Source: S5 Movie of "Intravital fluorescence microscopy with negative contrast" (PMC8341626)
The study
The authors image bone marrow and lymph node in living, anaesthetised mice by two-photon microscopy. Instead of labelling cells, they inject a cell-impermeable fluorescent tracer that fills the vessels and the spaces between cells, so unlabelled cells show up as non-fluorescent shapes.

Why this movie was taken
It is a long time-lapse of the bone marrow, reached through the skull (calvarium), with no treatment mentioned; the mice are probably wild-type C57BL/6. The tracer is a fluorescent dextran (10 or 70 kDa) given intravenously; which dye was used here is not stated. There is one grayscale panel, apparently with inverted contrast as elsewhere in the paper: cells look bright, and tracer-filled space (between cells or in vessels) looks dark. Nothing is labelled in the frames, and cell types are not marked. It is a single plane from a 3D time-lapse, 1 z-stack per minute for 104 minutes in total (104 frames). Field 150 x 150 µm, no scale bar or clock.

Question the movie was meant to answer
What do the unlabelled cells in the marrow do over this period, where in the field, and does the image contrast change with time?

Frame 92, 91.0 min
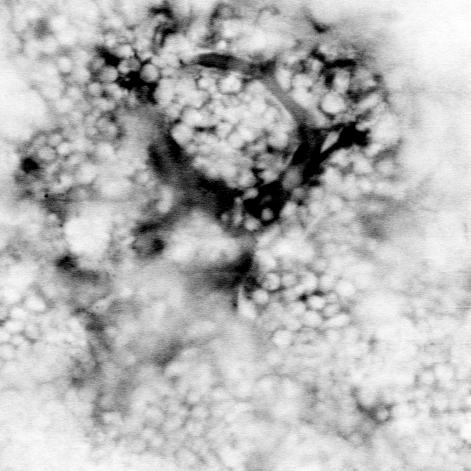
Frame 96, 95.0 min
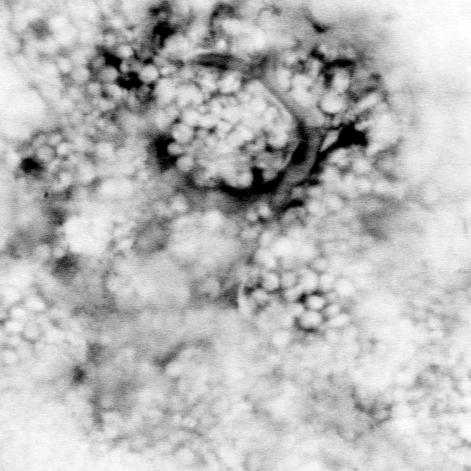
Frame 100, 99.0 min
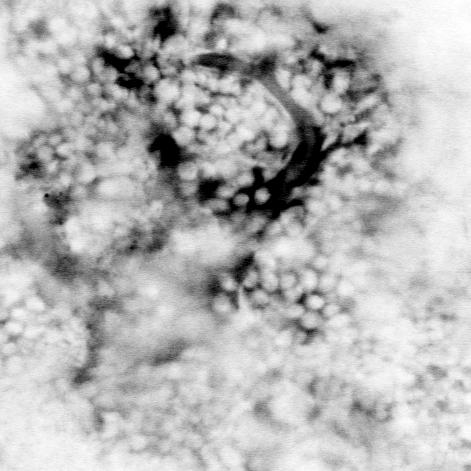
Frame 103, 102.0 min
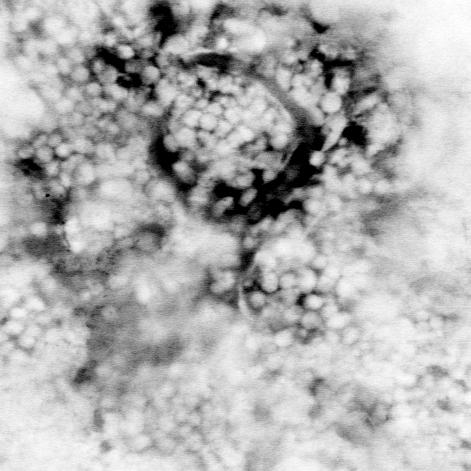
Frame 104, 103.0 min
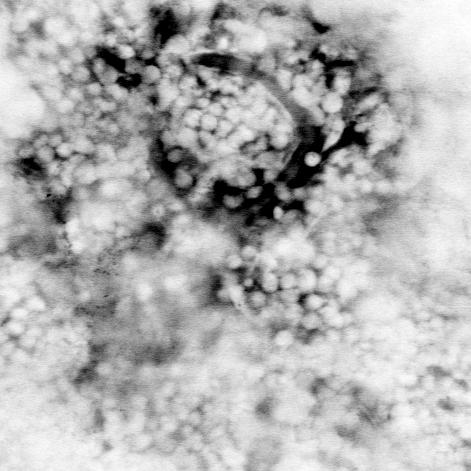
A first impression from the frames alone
A body plugs a narrow channel, protrudes, then appears as a free round cell in plasma. An elongated body enters the channel at 98-99 min, a mass fills it at 100 min, a rounded end protrudes at 101-102 min, and at 103 min a round cell ringed by plasma lies at the mouth with the channel reopened. This is the most continuous deformation-and-release sequence in the movie. It suggests narrow links between sinusoidal spaces may act as temporary valves, or that a marrow cell entered blood here. The movie ends before its fate is known.

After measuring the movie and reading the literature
Marrow cell squeezes through gap, probably into blood
In one movie of living mouse marrow, one cell moved from a dye-filled pocket beside a blood vessel through a gap about 2 micrometres wide and appeared as a round body in the vessel in the last frame; a similar but less certain sequence had occurred at the same gap about half an hour earlier.

Tests that would decide this could not be run: no endothelial or cell label, no neighbouring planes, no fast flow and no later frames are published. What follows is one clear event and one probable event in one mouse.

Blood cells made in the marrow must cross the thin wall of a sinusoid to reach the circulation. The flagged sequence is real and is best read, at about 65%, as one such crossing. Beforehand a black dye-filled pool lies right of a curved vessel, joined to it by a channel about 2.2 µm wide under a fixed spindle-shaped cell. A bright body enters the pool at frames 99-100, lies in the channel at 101, at the vessel mouth at 102-103 and is a round body surrounded by dye at 104. The channel is shut at 101 and 2.07 µm wide at 104. Protruding end and free body are similar in area, about 18-19 µm², although the tracked area falls 35% over the passage. Drift, brightness and repeated frames do not explain it, but a reference cell just above also changes, so slight local movement is present. A second mass wedges in the upper gap and remains.

Entry into blood is inferred. The vessel has a grey streak as expected of flowing red cells, the pool does not, and its outline follows its neighbours; similar extravascular pockets appear in Fig 1. Parts of the lumen are black too, and black is clipped, so a blind vascular recess remains possible at about 20%.

The valve idea is not supported. One vessel region shows no step at closure; another darkens, but from before closure and without recovery afterwards. Exchange with the pool cannot be measured.

The same gap was probably used before: body in the pool at frame 68, channel filled at 69, protrusion at 70-73, gap open at 74, round body in the vessel at 75-76. This is weaker. Areas do not hold, the body reappears about 8 µm away, and a connectivity test finds the pool cut only at frame 73. Large channel filling occurred in 5 of 98 tested frames, all in these two episodes. Possible traffic from the lumen at frames 78-86 leaves direction open.

The paper says transendothelial migration is visible in this movie and shows one intravasation elsewhere, but not this event or reuse of a gap. Preferred crossing sites are known for cells leaving blood. This is a further case of a known process, with a two-event hint of a reusable exit.

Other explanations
1. The pool is a blind recess or side branch of the sinusoid and a blood leukocyte crawled out of it: about 20%. For: open, equally black dye continuity. Against: no grey red-cell streak seen in the pool.

2. Coincidence, one body leaving the plane while another rolls in: about 8%. For: isolated round bodies occur nearby at (240-277,193-208); bright bodies sat at the mouth at fr 76-88. Against: overlap and similar size of tip and free body, and none above threshold at the mouth at fr 89-101.

3. Fragment shed from a larger cell such as a megakaryocyte: about 5%. For: small body, 35% area loss, a mass left in the upper gap. Against: that mass is already separate at fr 100 and does not move through.

4. Focus change or drift: about 2%. For: the reference cell changes. Against: registration and parenchyma are stable.

Temporary-valve claim: not supported and essentially untested. Upper-lumen grey shows no step at closure (127 at fr 99 and 101, 129 at 100; 139, 137, 122 at fr 102-104). A second vessel region did darken, from 94 at fr 98 to 64 at fr 101, but this began before closure and stayed at 67-69 after reopening, so it does not follow the plug. Pool exchange cannot be seen because black is clipped.

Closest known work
Nearest opened: PMC8341626 (source). Same: a marrow cell enters a sinusoid, seen by negative contrast (S6, Fig 5c). Left as new: only the possible second use of the same gap, and the side pool with an open channel.
PMC10407253 (opened in passages): a second wave of neutrophils crosses near the first; cultured endothelium, leaving blood, minutes apart.
PMC7363928 (opened in passages): two-photon imaging of neutrophils mobilised into the calvarial sinus after lactate; no single-gap sequence in the passages read.
PMC6211653 (opened in passages): megakaryocyte large protrusions into sinusoids; anchored, different cell.
PMC5735140 (opened in passages): long-term marrow imaging; no match in those passages.
Abstracts only: PMC8437435, PMC9827561 (transmigration hotspots in inflammation, leaving blood), PMC7156750 (contractile marrow vessels).

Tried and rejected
Valve effect on stream grey: no change timed to closure. Connectivity of the pool: cut at fr 73 and 101-103, but connected at fr 69-72, which disagrees with the width measure for the earlier episode. Threshold sizing of the fr 99 body and fr 76 cell fails because they merge with neighbours. Centre-surround detector: mostly two fixed structures. Radial profile for a biconcave red cell: no central dip. Widening at the mid position from 1.13 (fr 1-20) to 1.70 (fr 21-40) and 2.29 µm (fr 41-60) was not separated from slow refocusing. Sizing the S6 cell by threshold failed. Use of the upper gap at fr 79-86 by a body seemingly coming from the lumen would argue for two-way traffic and against a one-way exit gate, but is too ambiguous to count.

